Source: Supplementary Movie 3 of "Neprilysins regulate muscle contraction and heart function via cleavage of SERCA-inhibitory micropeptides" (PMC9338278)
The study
The authors raise or lower the peptidase Neprilysin 4 (Nep4) in Drosophila heart and body wall muscle. They test what this does to heartbeat, muscle contraction and calcium handling.

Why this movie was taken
It is one of four representative heart recordings, one per genotype (driver control, active Nep4 overexpression, inactive Nep4 overexpression, nep4 knockdown). This one, labelled tinC-Gal4 > UAS-Nep4-E873Q, overexpresses in heart muscle cells a Nep4 made catalytically inactive by a point mutation in its zinc-binding motif. The methods describe 1-week-old males, opened from the ventral side in artificial hemolymph as a semi-intact preparation, with the head and most internal organs removed and the heart (dorsal vessel) left in place. Single greyscale view, apparently transmitted light with no fluorescent marker, high-speed camera, 10× objective. The recording is stated to last 30 s; there is no printed clock or scale bar. Many frames in the file may be repeats, so the true frame interval is unsure.

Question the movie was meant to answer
How does the heart beat, in rate and rhythm, when heart muscle cells make extra inactive Nep4?

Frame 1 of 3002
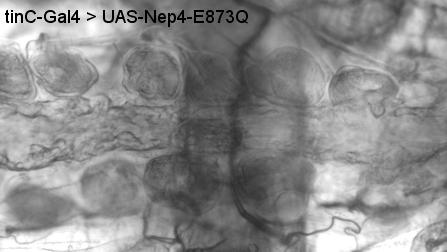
The fly heart lies open here as a muscular tube running lengthwise through the abdomen, its two margins drawn by wavy, fibrous edges in unlabelled transmitted light. Large rounded cells flanking both sides are most likely pericardial nephrocytes, which filter hemolymph, and the dark branching tubes are probably tracheae supplying air. Fine lengthwise striations over the tube fit the ventral longitudinal muscle layer that lies beneath the heart.

In the fly heart generally, cardiomyocytes set their own rhythm. Calcium enters and is released from the sarcoplasmic reticulum, the circular myofibrils shorten and the lumen narrows; SERCA then pumps calcium back into the store and the wall relaxes. Sarcolamban micropeptides restrain SERCA, so a peptidase that cleaves them could alter the beat. These cardiomyocytes make extra Nep4-E873Q, which should lack cleaving activity, so the recording asks whether excess Nep4 protein disturbs rhythm without added catalysis.

At this instant the wall at the more fibrous end is gathered into dark folds and stands clear of the nephrocytes beside it, while the other end has a paler, clearer interior. Folded margins with a gap outside them suit a contracted wall better than a filled one, but without a second diameter for comparison the phase is provisional, and rate and rhythm cannot yet be judged.

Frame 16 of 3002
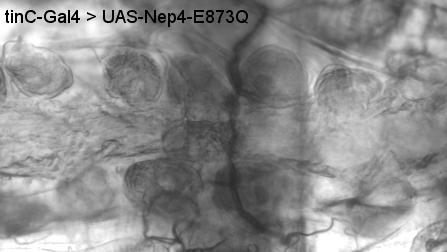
The heart is relaxing: its wall spreads outward and the lumen refills. The margins, sharply folded at first, move apart, so the tube now reaches up to and partly over the flanking nephrocytes, closing much of the gap beside them. That supports reading the folds in frame 1 as wall buckled by contraction.

The heart and its attached nephrocytes also slide together along the body axis toward the fibrous end, while the nearby body-wall tracheae hardly move. The cardiac tissue probably recoils lengthwise, perhaps tugged by a neighbouring stretch of heart; blurring of some margins suggests movement in depth too.

Most of this movement is finished by frame 11, and the heart then stays wide. SERCA clearing cytosolic calcium, with elastic recoil of the alary muscles and matrix, would explain such relaxation, though no calcium is imaged. So cardiomyocytes with extra Nep4-E873Q can relax, but this partial cycle gives neither rate nor rhythm.

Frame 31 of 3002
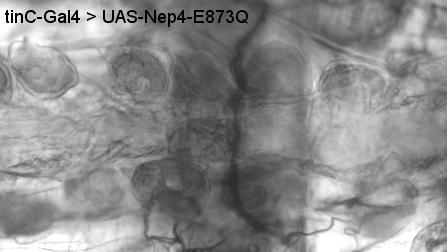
The heart settles into its resting position after relaxing. The tube slides back along the body axis with its nephrocytes, toward the end with the clearer lumen, by roughly a third of the distance they had just travelled the other way. The large trachea crossing it bows the same way at mid-length, though its two ends stay put, so this is heart movement rather than drift of the preparation. The return is over by about frame 25, and the heart then lies almost still.

The tube stays wide at both ends throughout, so this return is probably passive: the relaxing heart overshot toward the fibrous end, and stretched matrix and alary muscles bring it back. The pale gap beside the nephrocytes at the fibrous end changes mainly because those cells slide past the wall, and the wall itself draws in only slightly, with none of the folds of frame 1. Some refocusing of the nephrocytes suggests tilt or depth movement too.

Cardiomyocyte calcium is presumably low during this quiet phase, though it is not imaged. Without another narrowing there is no complete beat yet, and rate and rhythm remain open.

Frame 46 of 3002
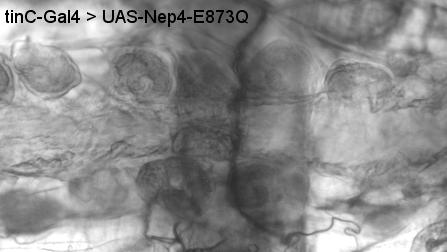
The heart is leaving diastole and starting to contract at its clearer end. It hardly changes until about frame 41, then slides toward that end with its nephrocytes. Those at the clearer end move about twice as far as those at the fibrous end, while the tracheal ends beside the heart stay put. This gradient suggests stretch from a pull nearer the clearer end, probably cardiomyocytes shortening there or just outside the view.

The wall at that end gives some support: its lower margin tilts slightly inward and the neighbouring nephrocyte flattens. Mid-tube, the diameter is about the same, so the contraction is local so far. Several nephrocytes change focus, so tilt or depth movement could also produce part of this.

The stillness from about frame 25 to frame 41 is best read as a real rest, in which the wall stays wide and the stores of calcium could refill. No full beat is established yet.

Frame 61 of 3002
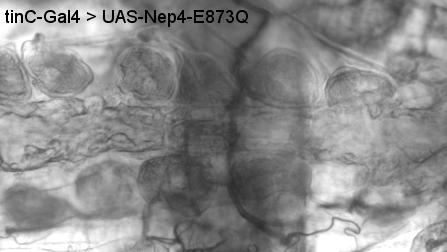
The heart wall is now contracting along the whole visible tube. At the end with the fibrous margins, the walls draw inward and buckle again into the dark folds described in frame 1, and a clear gap reopens between the wall and the nephrocytes. The clearer end narrows at least as strongly and a little earlier: its walls have come in by frame 55 and its pale lumen becomes duller. More than one set of cardiomyocytes is therefore shortening.

The heart first completes its lengthwise slide, with folding already under way by frame 53. The nephrocytes at mid-length then slip back, while those at the folded end stay displaced and so come closer to them. That stretch is therefore shortening along its axis as well as narrowing, probably because calcium release has activated the obliquely or circularly arranged myofibrils while the wall gathers up.

With the relaxation seen earlier, this gives roughly one contraction–relaxation–contraction sequence. Heart cells with extra Nep4-E873Q can thus re-contract after filling, but a single sequence with uncertain frame timing cannot show rate or regularity.

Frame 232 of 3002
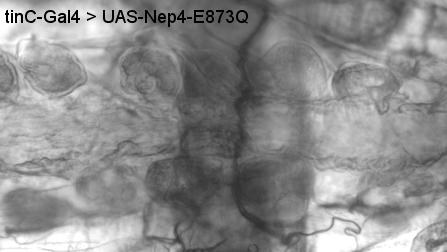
The heart repeats the same beat, and frame 232 catches the third contraction since frame 61 at an early stage. At the clearer end the margins have just drawn together and the tissue has moved toward that end, while the fibrous end is only beginning to gather. In the preceding cycle this state (frame 172) was followed by buckling of the fibrous end (frame 179), then by refilling along the tube by frame 187. Contraction probably spreads from the clearer end to the fibrous end as depolarisation passes between coupled cardiomyocytes, so frame 61 showed the later part of a beat.

At frame 187 the nephrocytes have overshot toward the fibrous end; they drift back by about frame 200 and then lie still, with the wall wide, until about frame 223. This is a real diastolic rest, with cytosolic calcium presumably low.

Folding at frames 1, 61 and 179 fits beats about 60 frames apart. If 3002 frames span 30 s, that is roughly 0.6 s per beat, or 1.7 Hz. Extra Nep4-E873Q thus appears compatible with orderly beating here, but the control comparison and longer-term regularity remain untested.

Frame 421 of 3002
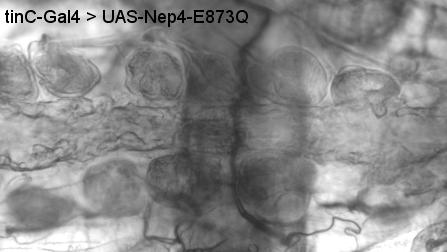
The heart is still beating steadily: at frame 421 the fibrous end is fully contracted, with nearly the same wall folds and nephrocyte gap as at frame 361. Folded states at frames 1, 61, 179, 361 and 421 all fit a cycle close to 60 frames, with no beat missing over about seven cycles. The beats since frame 232 are marginally slower, about 61–65 frames apart, which could be ordinary pacemaker variation. The 1.7 Hz estimate holds if the 30 s timing does.

Relaxation follows the same path as contraction. The clearer end has already widened at frame 369 while the fibrous end is still folded, and that end opens by 376. Both ends stay wide until about frame 406, roughly half the cycle. The clearer end then narrows by 413 and the fibrous end by 421. An activation wave, with SERCA clearing calcium in the same order, would explain this.

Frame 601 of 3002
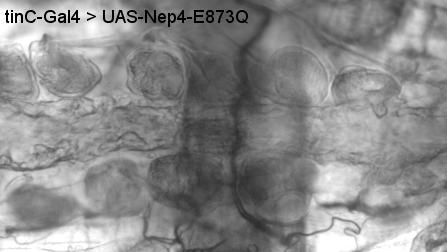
The heart is still beating with the same pattern, and at frame 601 it is near full contraction again. The fibrous wall buckles into almost the same folds as at frame 421, and the gap beside the nephrocytes is as wide. Folded states at frames 541 and 601 keep the cycle close to 60 frames, so contraction shows no obvious weakening or rhythm change by about the tenth cycle. The nephrocytes sit slightly nearer the clearer end than at frame 421, so the phase differs a little; sampling this coarse cannot exclude small timing changes.

This cycle also supports elastic rebound. As the fibrous end relaxes, its nephrocytes overshoot toward that end at frame 556, return partway by 563, then barely move while the wall stays wide until 586. Stretched matrix and alary muscles probably settle there, with cardiomyocyte calcium presumably low. Narrowing at the clearer end by 593 starts the next beat.

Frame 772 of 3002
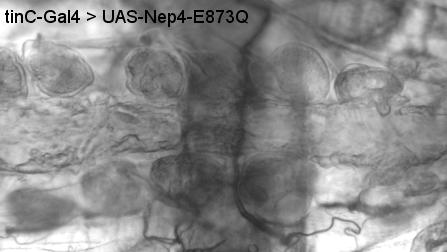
The heart is entering another contraction, and its beat looks unchanged after about twelve cycles. At frame 772 the clearer end has narrowed while the fibrous end is only starting to gather, closely matching frame 712 one cycle earlier. The fibrous wall is fully folded at frame 719, so the roughly 60-frame cycle holds, within a sampling step of 7–8 frames.

Both ends stay wide from frame 727 to 765. Rest therefore takes nearer two-thirds of this cycle than the half I estimated earlier, though coarse sampling may explain the difference. Such a pause would give SERCA time to refill the calcium store and hemolymph time to enter, but neither is visible.

At frame 719 the clearer end is already widening, so the wave again runs toward the fibrous end. Adult fly hearts can reverse beat direction by switching pacemakers, but none of the sampled cycles shows that. With the head removed, this steady rhythm is probably generated largely within the heart.

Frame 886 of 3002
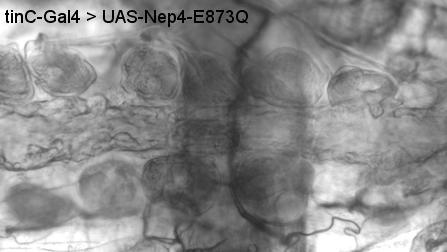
The heart keeps the same beat, with no visible loss of contraction, but the cycle may have shortened slightly. At frame 886 the fibrous wall is gathered into the familiar folds and the nephrocyte gap has reopened, much as at frames 826–833 one beat earlier. Frame 886 sits between those two in phase, and is further into contraction than frame 772 was. That suggests about 55–57 frames per beat rather than 60, or roughly 1.8 Hz if the stated duration holds. This is near the sampling limit and could be ordinary pacemaker variation, so I would call the rhythm close to regular rather than strictly fixed.

Both active phases are fast. The folded wall at 833 is wide by 841, with its nephrocytes displaced toward the fibrous end, then hardly moves until 879 before contracting again by 886. This again supports a rest of about two-thirds of the cycle. Rapid opening fits prompt calcium removal and elastic recoil, so excess Nep4-E873Q has not obviously prevented relaxation, though only the control could reveal subtler slowing.

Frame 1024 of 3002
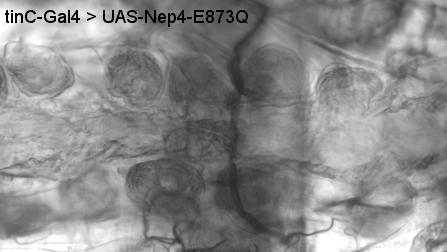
The heart has completed about two more beats and is back in early diastole at frame 1024, with the fibrous wall spread against the nephrocytes. Wall and nephrocyte positions almost exactly match frame 964, and these beats are about 58–60 frames apart. The slight shortening at frame 886 was therefore a small, brief variation of the kind a spontaneous pacemaker shows; rhythm still appears regular, at about 1.7 Hz if the stated duration holds.

The wave keeps its direction. The clearer end has contracted by frame 994 while the fibrous end is still wide; the fibrous wall is folded at 1001 and still folded at 1009, as the clearer end reopens, then opens by 1017. Local activation and relaxation thus probably pass between coupled cardiomyocytes in the same order.

The nephrocytes again overshoot toward the fibrous end at 1024, as at 964, which fits elastic recoil. Extra Nep4-E873Q has caused no visible arrhythmia or failed relaxation so far.

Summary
The fly heart is a muscular tube whose cardiomyocytes generate their own rhythm. In other work, calcium release shortens the myofibrils, and SERCA then clears the calcium so that the wall relaxes. Calcium was not imaged here.

The notes follow frames 1–1024, and the beat was then measured to the end of the file. The heart begins contracted, with its wall folded (frame 1), opens by frame 11 and contracts again from about frame 46 to frame 61. Each beat repeats this sequence: the clearer end narrows, the fibrous end buckles about 2–4 frames later (roughly 0.02–0.04 s), and the ends reopen in the same order. The tube then overshoots lengthwise with its nephrocytes, returns within about 0.1 s, and lies wide and nearly still until the next beat, so that diastole fills roughly half to two-thirds of the cycle.

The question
The heart with extra inactive Nep4 beats steadily. Over the whole file it makes 50 full contractions, on average 59.3 frames apart (SD 2.2, range about 54–65). If 3002 frames span 30 s, that is about 0.59 s per beat, 1.7 Hz or 101 beats per minute, varying by about 4%. There is no pause or missed beat, and the wall reopens after every contraction.

The paper's driver-control movie also beats without a pause, a little more slowly and variably (about 65 frames apart, SD 4). The active Nep4 movie, by contrast, shows no full beats for about 18 of its 30 s, only small movements, and the knockdown movie is irregular, with stretches of about 3–4 s lacking full beats. This heart therefore resembles the control, as expected if the rhythm loss needs Nep4 catalysis. In earlier work the same inactive Nep4 also failed to reproduce several effects of the active enzyme, though overexpressing either form in muscle caused late larval death (PMC5140268). Each movie shows one animal, so the small rate difference from the control means little, and neither Nep4 level nor cleavage is visible.

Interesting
First, contraction began at the clearer end in all 50 beats, which suggests one dominant pacemaker, or one entry point into this stretch of heart. I am fairly confident of the direction, but not of which end is anterior. Calcium imaging along the whole heart, or cutting it between segments, would test this.

Second, the heart overshoots lengthwise in early diastole (frames 556, 964, 1024) and carries its nephrocytes with it, by about 40% of the preceding contraction stroke. In one late beat (near frame 2430) the heart contracted on time with a smaller lengthwise stroke and no overshoot, which fits recoil of stretched tissue. Elastic energy stored in matrix and alary muscles may help refilling; in other work, pupal hearts without alary muscles fail to open (PMC10744189). The motion might also stir hemolymph around these filtering cells. The overshoot is clear; its function is a guess. Cutting alary muscles or depleting matrix collagen, while tracking diameter and tracer uptake, would test both ideas.

Third, the cycle wanders slightly without a lasting trend: about 60 frames before frame 600, 58 up to frame 1024 and 59 afterwards. Both ends of the heart agree on each interval to within about one frame, so these small changes are probably real pacemaker variation. They are smaller than in the control, but only more animals could show whether that matters.

